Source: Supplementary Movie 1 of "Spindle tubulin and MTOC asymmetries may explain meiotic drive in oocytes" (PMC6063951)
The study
The authors film chromosomes in live oocytes from F1 hybrid (C57Bl/6×SJL) mice during the first meiotic division. Parental strain differences in centromeric chromatin let them tell apart the two homologue pairs of certain bivalents and follow their orientation relative to the oocyte cortex and centre.

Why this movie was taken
It follows bivalents in one oocyte; no drug treatment is indicated. The markers are H2B-mCherry (chromatin) and a fluorescent TALE probe, Maj.Sat.-mClover (major satellite repeats beside centromeres). The colours are not explained in the caption; red appears to be chromatin and cyan major satellite. The asterisks mark two bivalents with unequal major satellite signals:  (boxed) is the smaller, chromosome 17, with only one observable signal; * (circled) is larger, probably chromosome 4. Right: a small brightfield view of the oocyte with chromatin in red, above panels for enlargements of  and *. The clock runs from 03:00 to 08:20, apparently h:min after nuclear envelope breakdown, at 10 min intervals. Scale bar length is not stated.

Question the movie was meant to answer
How are the two marked bivalents oriented over time, and what happens to each of their halves?

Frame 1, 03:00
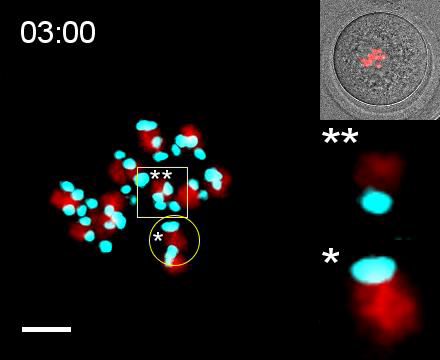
A mouse oocyte is in its first meiotic division, which will send one homologue of each pair into a tiny polar body and keep the other in the egg. Each of its 20 bivalents is two homologues held together by crossovers and by cohesin along their arms. Mouse centromeres lie at the chromosome ends, so the Maj.Sat.-mClover probe marks the pericentromeric tips where kinetochores attach, while H2B-mCherry shows the chromatin between. In mouse oocytes generally, a spindle without centrosomes assembles around the bivalents, biorients them over hours and moves toward the cortex before anaphase. In this hybrid, the two parental homologues of the marked bivalents carry unequal satellite arrays, so each half can be identified and its fate, egg or polar body, followed.

At 03:00 the oocyte is probably in prometaphase I: the bivalents form a loose, irregular cluster with satellite foci facing many directions, and no metaphase plate has formed. The chromatin sits well inside a round cell with no polar body visible, so homologues have not separated. Bivalent  shows satellite at one end only, and the enlargement of * shows one large focus capping its chromatin. Without a labelled spindle or clear axis, neither can yet be assigned an egg or cortical side.

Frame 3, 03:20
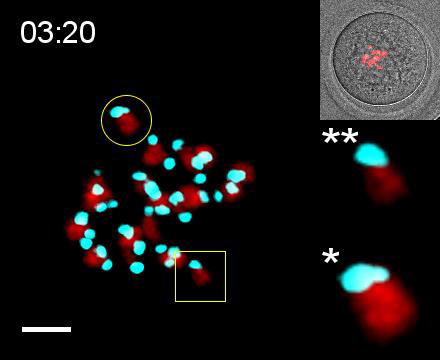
The oocyte is still in prometaphase I, and its bivalents are becoming more dispersed rather than gathering into a plate. Chromatin has spread into more separate masses, still well inside the cell, and satellite tips point in many directions. By the authors' marks, both tracked bivalents have moved from within or beside the group to its opposite edges, with most of that shift by 03:10. Bivalent  has also turned over: its single satellite end swings through a large angle and now faces back toward the group. Bivalent * keeps its satellite cap on the same side, now facing away from the group. The cap resolves into unequal lobes, perhaps sister pericentromeres or both homologues' satellites seen together.

Such reversals suggest attachments are not yet stable. In mouse oocytes generally, Aurora B/C kinases release incorrect kinetochore–microtubule attachments, allowing repeated reorientation. A flattened projection could exaggerate these displacements, and neither homologue's fate is set here.

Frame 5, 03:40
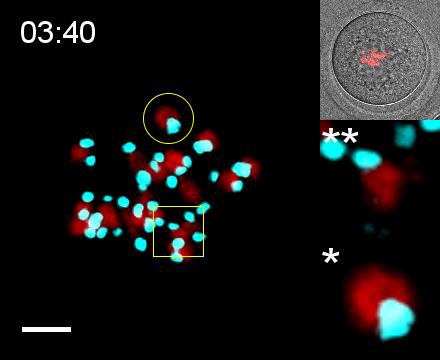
Orientation is still unsettled in prometaphase I, but the two marked bivalents now behave differently. Bivalent * turns over: its large satellite cap faces away from the group until 03:30, then points toward it at 03:40, while the bivalent stays at the group's edge. At 03:30 a much smaller focus appears separately on its flank, favouring the earlier reading that the unequal lobes belong to the two homologues, strong and weak. The weak one is not resolved at 03:40, perhaps hidden behind or merged with the cap.

Bivalent  keeps its satellite end facing the same way and rejoins its neighbours, mostly after 03:30. The chromatin becomes shallower along one direction, a possible start of congression, though there is still no plate.

Motors and microtubules are probably drawing  inward, while * exchanges attachments. Ten-minute sampling leaves the route of the flip unseen, and the chromatin remains well inside the cell, so neither fate is set.

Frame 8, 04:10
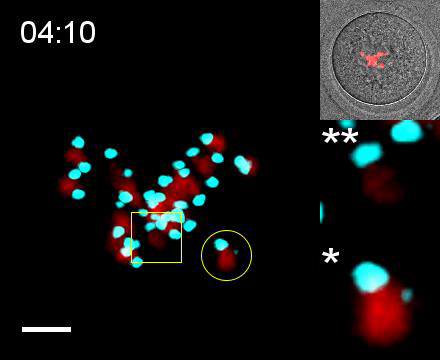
Bivalent * is still mobile and apparently not bioriented. Between 03:40 and 04:00 it travels from one edge of the group to the opposite side, ending outside it; projection cannot show whether it passes through or around its neighbours. Its strong satellite cap leads the way, consistent with microtubules pulling mainly on that homologue's kinetochore. By 04:10 it has stopped travelling and turned its cap back toward the group. The weak focus reappears beside the cap at 04:00 and separates onto the same flank at 04:10, supporting the two-homologue reading. With both centromeres on one side, the homologues are probably not yet pulled toward opposite poles.

Bivalent  shifts position but keeps its satellite end facing the same way, so its attachment may be steadier. A few outlying bivalents now carry satellites at opposite ends, perhaps early stretching between poles. The shallow band of 03:40–03:50 gives way to a central mass with projecting arms, so it was not sustained congression. The chromatin remains well inside the cell.

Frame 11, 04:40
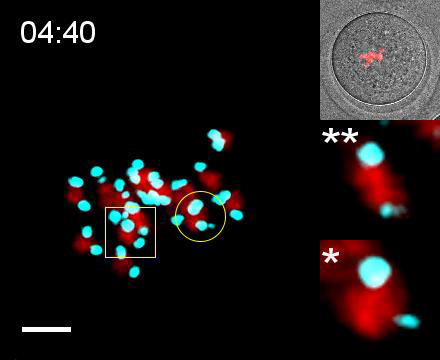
Bivalent * rejoins the group and begins to look bioriented. It makes most of the return by 04:20, with its strong satellite cap still facing the same way, and then stays near the group's edge. Over the next two frames its weak focus shifts step by step down the flank, away from the cap, and by 04:40 it projects from nearly the opposite end. The weak homologue's kinetochore has probably been captured from the other pole, so the two homologues are now pulled apart against the crossovers and arm cohesin that hold them together.

Bivalent  keeps its orientation, and its chromatin looks longer by 04:40. The small focus at its far end probably belongs to a neighbour, since  has only one observable signal.

More bivalents now carry satellites at opposite ends along similar axes, and the group is becoming a ragged band across that direction, suggesting a shared spindle axis. One outlier still has both satellites on one side. The chromatin remains well inside the cell, so the egg and cortical sides are still undecided.

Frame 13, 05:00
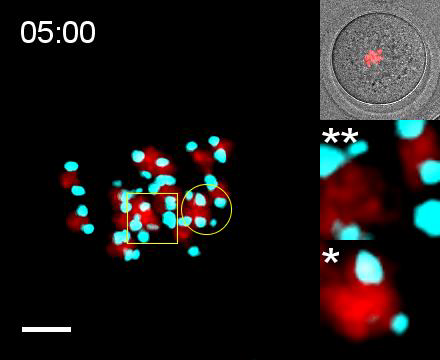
Bivalent * now keeps its biorientation, the first sign of lasting attachment after its earlier flips. Its strong satellite cap and weak focus stay at opposite ends through 04:50 and 05:00, so its homologues' kinetochores are probably held by opposing poles. Tension across a bivalent is known to stabilise correct attachments by moving kinetochores beyond Aurora kinase's reach, which could explain the change.

Bivalent  is drawn deeper among its neighbours by 04:50, with its strong satellite end facing the same way. The faint far-end focus is still there, so the earlier neighbour reading is less certain. At 05:00 neighbouring satellites crowd its enlargement, and its orientation cannot be read.

The outlier with both satellites on one side now shows them farther apart, perhaps an early step toward biorientation. The main group is more compact, although two bivalents, each with satellites at opposite ends, still lie apart from it. The oocyte has no finished plate, and its chromatin remains well inside the cell.

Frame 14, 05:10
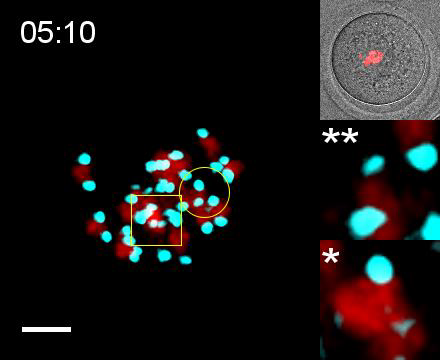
Bivalent * appears to remain bioriented. Its strong satellite cap stays at the same end, but the weak focus is fainter and overlies the lower flank chromatin instead of projecting beyond it, perhaps because the bivalent has rolled in depth, so opposing tension is less clearly shown than at 05:00.

Bivalent  becomes readable again as a slimmer body with a large satellite mass at one end and a small focus at the other. That resembles an unequal pair under tension, but  has only one observable signal, so one focus probably belongs to a neighbour.

The two outliers with satellites at opposite ends both move closer to the group while keeping their orientation. This looks like late congression, with microtubules and motors probably drawing already stretched bivalents inward. Across the group, another bivalent still seems to carry both satellites on one side. The oocyte therefore remains in prometaphase, its chromatin central and fates unset.

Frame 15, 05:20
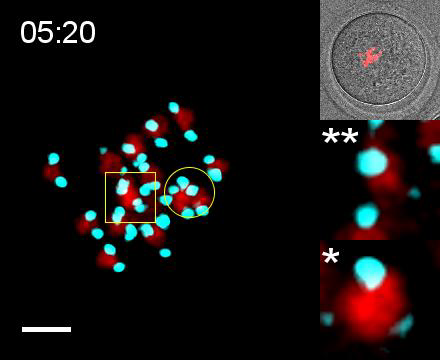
The oocyte's bivalents separate sideways rather than tighten into a plate, while orienting along a shared axis. Several around the edge are now resolved individually, with satellites at opposite ends pointing in similar directions, so biorientation appears to be spreading before alignment is complete. A developing bipolar spindle probably sets this axis. The farthest outlier keeps its stretched orientation but does not close its gap, so the inward step at 05:10 was not steady congression. Another bivalent still carries both satellites on one side.

Bivalent * looks bioriented more clearly again: its cap stays put and the weak focus sits at the opposite edge of the chromatin, supporting a roll in depth at 05:10 over lost attachment.

Bivalent  now has its large satellite at the end opposite the dominant mass of 05:10. Either it reversed within ten minutes, or that earlier mass belonged to a neighbour; crowding leaves both possible. The chromatin remains well inside the cell, its homologues still paired.

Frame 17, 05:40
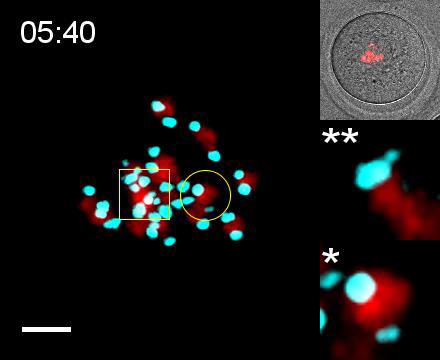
The oocyte's bivalents are congressing unevenly: most are drawn into a more compact band across the shared axis, while a few lag. The far outlier closes much of its gap, mainly by 05:30, and nearly meets another bivalent at the group's edge. Two bivalents, already stretched along that axis, remain displaced toward one apparent spindle pole, separated from the group. Biorientation alone therefore does not guarantee alignment; sliding toward the equator is probably a slower, separate process.

Bivalent * stays bioriented. Its strong cap and weak focus remain on opposite sides in all three frames, and by 05:40 the weak focus stands clear of the chromatin, consistent with opposing pull.

Bivalent  becomes clearer: its strong satellite keeps the same end while chromatin trails away with no focus at the visible far end. This favours the earlier far-end foci being neighbours', but does not settle whether  reversed before 05:20. The chromatin remains well inside the cell.

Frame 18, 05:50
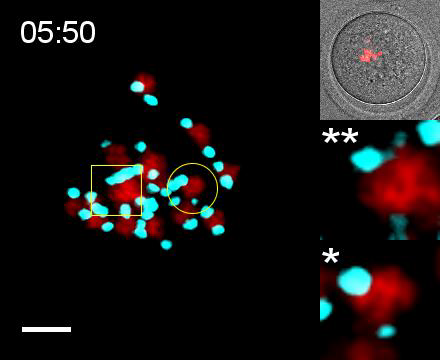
The oocyte's central bivalents briefly show plate-like order. Satellites scattered through the chromatin at 05:40 now lie mostly in two rows along opposite edges, with chromatin between them. Opposing microtubule pull may be turning paired homologues to face opposite poles together, but the central group is no shallower along the axis of bivalent * than before, and one row is a merged streak of foci, so a turn in depth could produce the pattern without bivalents having reached one plane.

Alignment is still incomplete. The farther of the two polar bivalents moves away from the group, while the other keeps its distance, although both retain satellites at opposite ends. This supports biorientation and congression being separable, and suggests that forces toward the near pole are still winning on the farther one.

Bivalent * keeps its strong cap and weak focus on opposite sides, so its biorientation has lasted. Bivalent  keeps its strong end facing the same way as at 05:40, but its far end merges with neighbouring chromatin, so biorientation cannot be confirmed. The chromatin remains well inside the cell and the homologues still paired.

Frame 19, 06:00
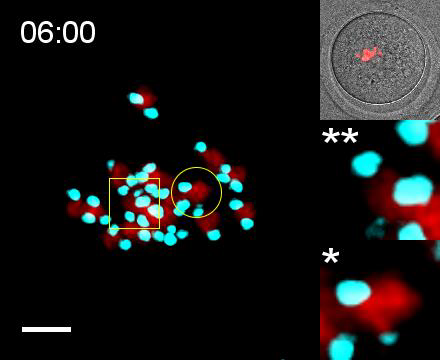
The two-row order of 05:50 does not hold, and congression makes no clear gain. The group looks flatter and wider, with satellites again scattered through its centre as well as along its edges, but its depth along the axis of bivalent * is unchanged. The bivalents have probably tilted or rolled in depth, so that near and far ones overlap in projection; that makes 05:50 a favourable view rather than a plate.

The two polar laggards diverge. The nearer one reaches the band's edge beside a neighbour, still stretched along the axis. The farther one gains nothing on the group.

Bivalent * keeps its cap and weak focus on opposite sides. The strong satellite of bivalent  keeps its orientation and now sits slightly clear of the chromatin, consistent with poleward pull. A dim focus recurs beyond its far end, but crowding prevents assigning it.

The spindle has begun to leave the cell centre. The chromatin's offset, steady at roughly 5% of the oocyte's diameter until about 05:20, has reached about 10%, toward the side that the strong homologues face, although the cortex is still far away.

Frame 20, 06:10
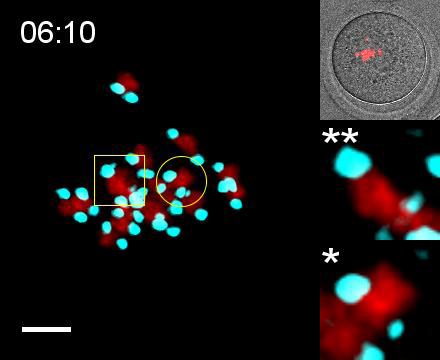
The oocyte's chromosome group turns as a whole while its marked bivalents hold their attachments. Since 05:50 the axis of bivalent * has swung by about 15 degrees, and the axis of the farthest laggard turns the same way. Such shared tilting points to a rotating spindle rather than to each bivalent moving alone.

Bivalent  is now at the group's edge and at its clearest: its strong satellite caps one tip, and the chromatin trails inward as a long body, as expected if one pole pulls this kinetochore while the partner resists. A small focus lies near the far end, still possibly a neighbour's. Bivalent * keeps its cap and weak focus on opposite sides, so both strong homologues appear to face the same pole.

Congression does not advance for the laggards. The nearer one remains stretched but displaced. The farther one has not closed its gap, and its satellites now sit closer together on one flank, suggesting a bent or tilted bivalent, or weaker opposing tension.

The chromatin keeps drifting slowly off centre, now by about 12% of the oocyte's diameter.

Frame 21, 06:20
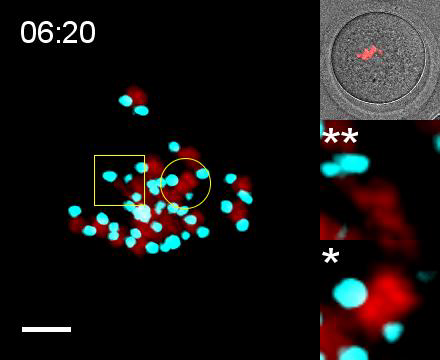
The oocyte's bivalents keep their orientations and mostly their places relative to one another, so the spindle is holding its arrangement rather than reorganising. The whole group appears displaced in the enlarged view, but within the oocyte the chromatin barely moves, so most of that displacement is recentring of the view. The farther laggard's gap hardly changes, and the nearer laggard gains a little on its neighbours. Two bivalents at one flank, overlapping at 06:10, now lie parallel with satellites at opposite ends, and satellites line the far-pole edge, supporting a shared axis without a complete plate.

Bivalent  ends farther toward the near pole relative to its neighbours, leaving its strong satellite more exposed. Faint, narrow chromatin now joins it to the bulk, perhaps stretched by poleward pull, although tilt could look similar. The satellite looks two-lobed in the enlargement: sister pericentromeres parting or an overlapping focus could explain this. Bivalent * keeps its cap and weak focus on opposite sides, consistent with lasting biorientation. The chromatin remains off-centre but away from the cortex, its homologues still paired.

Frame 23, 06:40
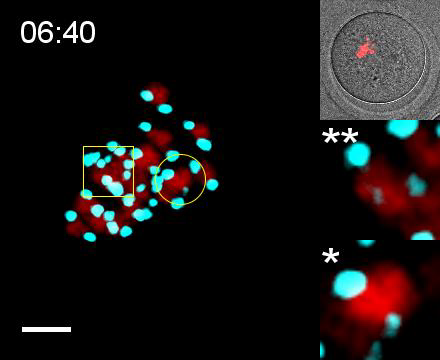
The spindle takes its largest step yet toward the cortex, and its bivalents draw in toward one plane as it goes. Between 06:30 and 06:40 the chromatin advances about 4% of the oocyte's diameter, and its offset from the centre reaches about 16%. In the same step the group narrows by roughly a third along the spindle axis while staying wide across it, giving the most band-like arrangement so far. The satellites of bivalent * keep their spacing, so a simple tilt of the spindle does not readily explain the narrowing. Congression of already bioriented bivalents fits better, although a turn in depth could contribute.

Two parallel bivalents on one flank, earlier displaced toward the far pole, shift toward the near pole without turning; the outer one arrives first. The farthest near-pole laggard loses about half its poleward offset but stays apart sideways.

Bivalent * keeps its cap and weak focus on opposite sides. Bivalent  is marked deeper in the group at 06:30 and near its edge again at 06:40. Its strong satellite faces the same pole and is now single, so the 06:20 lobes were probably overlapping foci. Another satellite occupies nearly its old position at 06:30, weakening certainty about that step.

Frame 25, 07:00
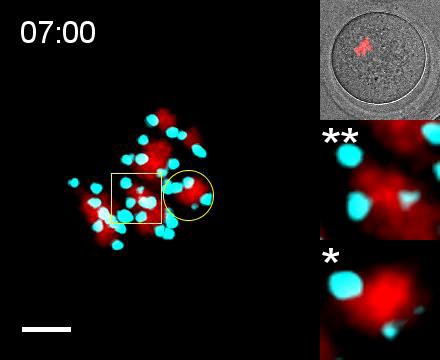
The oocyte's bivalents hold the narrow band reached at 06:40 while the spindle carries them on toward the cortex. The band's depth along the spindle axis stays almost the same through 06:50 and 07:00, so this alignment is more than a single view, though it is not a finished plate. The farthest laggard closes part of its remaining gap over both steps, mostly sideways; the nearer one moves less, and both keep satellites at opposite ends. By 07:00 a gap opens within the group and many satellites overlap in clumps, perhaps because the spindle turned in depth.

Bivalent * keeps its strong cap and weak focus on opposite sides, at unchanged spacing, so its biorientation survives the migration. Bivalent  keeps its strong satellite facing the same pole, slightly clear of the chromatin at 07:00, but a large, probably neighbouring satellite beside it from 06:50 leaves its partner's attachment unreadable.

The chromatin is now off-centre by almost a fifth of the oocyte's diameter but short of the cortex, with homologues still paired.

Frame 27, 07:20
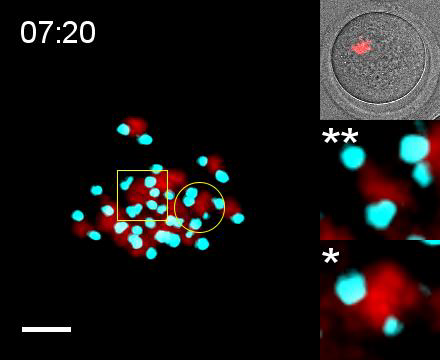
Congression reverses for one late bivalent. The outermost of the two holds near the group at 07:10, then by 07:20 moves away, mostly along the shared axis toward the pole that the strong homologues face, and a clear gap reopens. It keeps satellites at opposite ends, so this is probably an imbalance of forces on a bioriented bivalent rather than lost attachment. The other late bivalent shifts with its neighbours.

The main group closes its internal gap and broadens along the spindle axis, ending the narrow band that had lasted from 06:40 to 07:10. Several edge bivalents now lie nearly parallel, showing that orientation is shared although alignment is not; a turn in depth may contribute to the new outline.

Bivalent * keeps its strong cap and weak focus on opposite sides. Bivalent  keeps its strong satellite facing the same pole; the large satellite at its far end is probably a neighbour's, since  has one observable signal. The spindle continues slowly toward the cortex, with the chromatin off-centre by about a fifth of the oocyte's diameter, and the homologues remain paired.

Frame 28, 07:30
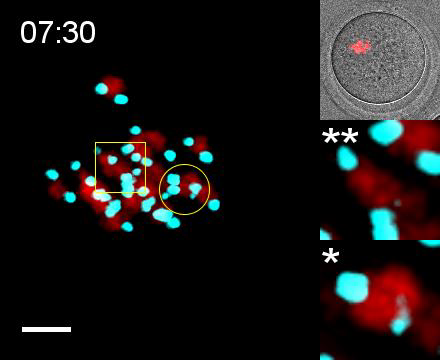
The spindle keeps creeping toward the cortex while its bivalents hold their attachments. All bivalents appear to jump together toward the pole that the strong homologues face, but within the oocyte the chromatin advances only slightly, by less than 2% of the cell's diameter, so most of that shared jump is recentring of the enlarged view. The advance itself is in line with the steady migration of the last two hours. In mouse oocytes generally, actin drives spindle migration, but nothing here labels it.

The outermost late bivalent stays stretched and its gap stays open, so the 07:20 setback was not quickly corrected. The group remains broad along the spindle axis, no closer to a plate.

Bivalent * stays bioriented. The faint streak beside its weak focus is probably a neighbour's satellite, which has moved across it in projection, not a stretched pericentromere. Bivalent  keeps its strong end facing the same pole; its chromatin now seems to pass beside the large far-end satellite, supporting that satellite's assignment to a neighbour. Homologues remain paired.

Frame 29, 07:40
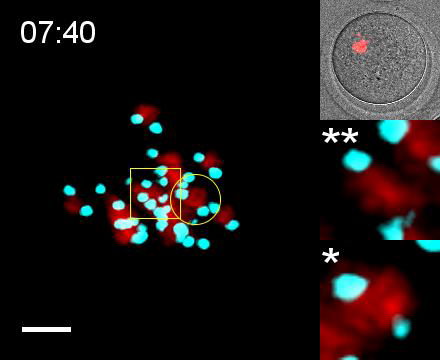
The spindle continues its slow approach to the cortex, with no reversal. Nearly all bivalents appear to move back from the pole that the strong homologues face, but within the oocyte the chromatin edges onward in the same direction as before, so that apparent retreat is recentring of the enlarged view. Its centroid is now off-centre by nearly a quarter of the cell's diameter.

Relative to its neighbours, the outermost late bivalent moves inward and narrows its gap, keeping satellites at opposite ends. Bivalent  also shifts inward among its neighbours, while * shifts slightly toward the cortical pole. Late congression could explain this, but a spindle rocking in depth would also move bivalents at different depths by different amounts. The group as a whole stays broad along the spindle axis.

Bivalent * keeps its cap and weak focus on opposite sides; the streak has largely gone, as expected of a passing neighbour. Bivalent  keeps its strong end facing the same pole, and its chromatin now stands farther from the large far-end satellite, strengthening that satellite's assignment to a neighbour. Homologues remain paired.

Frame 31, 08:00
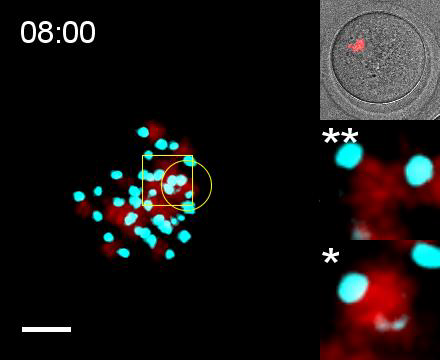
The oocyte's bivalents now converge from both sides along the spindle axis. By 07:50 those on the far-pole side shift toward the pole that the strong homologues face; by 08:00 the outermost late bivalent advances the opposite way and meets its neighbours. The group shortens by roughly a third along the axis, returning to the depth of the narrow band of 06:40 to 07:10, while the satellites of traceable edge bivalents keep similar spacing and orientation. This favours balancing forces drawing bioriented bivalents toward one plane over tilt alone, though a finished plate has not formed.

The spindle has also carried the chromatin far off centre: its centroid now lies about a quarter of the oocyte's diameter from the centre, and as far from the nearest cortex.

Bivalent * keeps its strong cap opposite the weak side, so it probably remains bioriented. At 08:00 two dim foci replace the single weak one; parted sister pericentromeres or a neighbour could explain them.

Bivalent  keeps its strong end facing the same pole while the large far-end satellite is lost from its side, further supporting a neighbour. Only faint signal remains there. Homologues remain paired.

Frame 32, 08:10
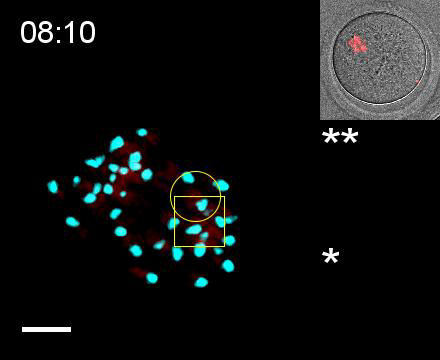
The oocyte has entered anaphase I: its homologues have separated into two groups, one toward the nearest cortex and the other deeper in the cell. Within ten minutes the single cluster splits, leaving a gap across its middle. Several edge chromosomes now lead poleward with their satellites while chromatin trails toward the other group, as expected of kinetochore-led movement. In oocytes generally, the anaphase-promoting complex activates separase, which cleaves arm cohesin and frees the crossovers, while protected centromeric cohesin keeps sisters together. A few satellites still lie near the gap, so some halves probably lag. Anaphase therefore began without a tidy plate having been seen.

Both marks now sit on the inner, egg-side group, whereas at 08:00 both strong satellites faced the cortical side. Either the marks follow the weak halves, with the strong ones bound for the polar body, or they follow the strong halves after a late turn hidden between frames. Bivalent  has only one observable satellite to follow, which speaks for the second reading, while the long-stable facing of * speaks for the first. Blank enlargements and several candidate satellites near the marks leave this open. No polar body is visible yet.

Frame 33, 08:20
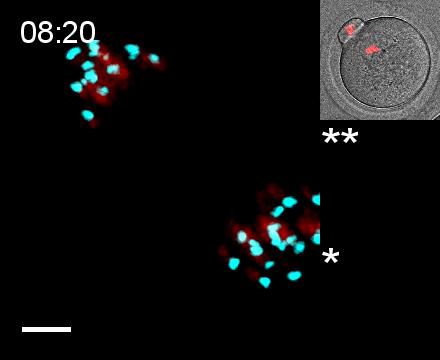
The oocyte has pushed one set of homologues out into a first polar body and kept the other in the egg. Since 08:10 the small split has become a wide separation, about a third of the oocyte's diameter: one chromatin group lies inside a bulge at the nearest cortex, with a boundary visible at its base, and the other lies deeper in the cell. Relative to the oocyte's centre, nearly all of the outward travel belongs to the cortical set, while the egg set stays at about the same depth. This fits a spindle that elongates while it is pushed into the cortex, a movement that formin-driven actin powers after anaphase onset in mouse oocytes (PMC6168559). A ring also constricts the neck in these divisions; whether it has sealed here cannot be seen.

No chromatin remains in the gap, so the halves that seemed to lag at 08:10 have probably caught up. The field edge cuts off the egg set, preventing a count.

The halves of * and  cannot be assigned. Their strong homologues last visibly faced the cortical pole, which points to the polar body, but both marks lay on the egg-side group at 08:10 and neither bivalent is marked now. One oocyte cannot show bias in any case.

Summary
In meiosis I, the mouse oocyte must attach the homologues of each bivalent to opposite spindle poles, then discard one set. From 03:00 to 04:10 its bivalents were scattered and the marked ones moved and turned. Bivalent * crossed the group, was probably bioriented by 04:40 and stayed so: its two satellites kept nearly constant spacing to 08:00. Other bivalents took up a shared axis by 05:20. Unstable attachments are known to be released until tension stabilises them, which fits this order, though spindle and kinases were unlabelled.

The chromatin stayed near the cell centre until about 05:20, then moved steadily toward the future polar body side at about 8% of the oocyte's diameter per hour (roughly 0.1 µm per minute for an oocyte of 75–80 µm), with its largest step at 06:40. The enlarged view largely follows the chromosomes and hides this. Congression came and went: a narrow band formed from 06:40 to 07:10, loosened by 07:20 and re-formed at 08:00. Homologues separated by 08:10, and a polar body held one set by 08:20, mostly through outward travel of the cortical set.

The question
The movie answers orientation better than fate. Bivalent * flipped at 03:40 and again by 04:10. From then to 08:00 its strong satellite stayed within about 40 degrees of the direction of the future polar body, and from 06:10 usually within 20. Its weak focus reached the opposite end by 04:40. Bivalent  turned over by 03:20 and was ambiguous from 05:00 to 05:20. From 05:40 its one signal faced that same side, clearest at 06:10. The fates are not resolved. The last clear orientations predict strong halves in the polar body, but at 08:10 both marks lie on the egg-side group. They may follow the weak halves, or the strong halves after a late turn within ten minutes. The enlargements are blank then, and by 08:20 neither half is marked.

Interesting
First, bivalent * took its lasting orientation by 04:40, some 40 minutes before the chromatin began to migrate. Its facing may therefore not need cortical closeness. Work on a mouse hybrid with unequal chromosome 4 and 17 centromeres reports that orientation bias arises before migration is complete and that one spindle half is already richer in microtubules (PMC8437031). I am fairly sure of the order in this one oocyte. Labelling tubulin, and comparing facing when actin-driven migration is blocked, would test this.

Second, bivalents that looked bioriented failed to hold a central position, and anaphase followed without a tidy plate having been seen. Unequal pole forces could explain this. Polar chromosomes are found occasionally in unmanipulated mouse oocytes (PMC5797964), and their checkpoint responds weakly to a few misaligned chromosomes (PMC3898714). I am fairly sure of the displacement, less of the missing plate, given tilt and ten-minute sampling. Faster 3D imaging with spindle poles and Mad2 labelled, plus egg chromosome counts, would test it.

Third, both strong homologues faced the cortical pole until 08:00, whereas the larger centromeres in the reported hybrid prefer the egg pole (PMC8437031). This oocyte may be an exception, may have reoriented its bivalents unseen just before anaphase, or satellite signal may not track centromere strength. Two independent bivalents would agree half the time, so my confidence is low. Imaging every minute or so into anaphase, with kinetochore size measured in many oocytes, would test it.

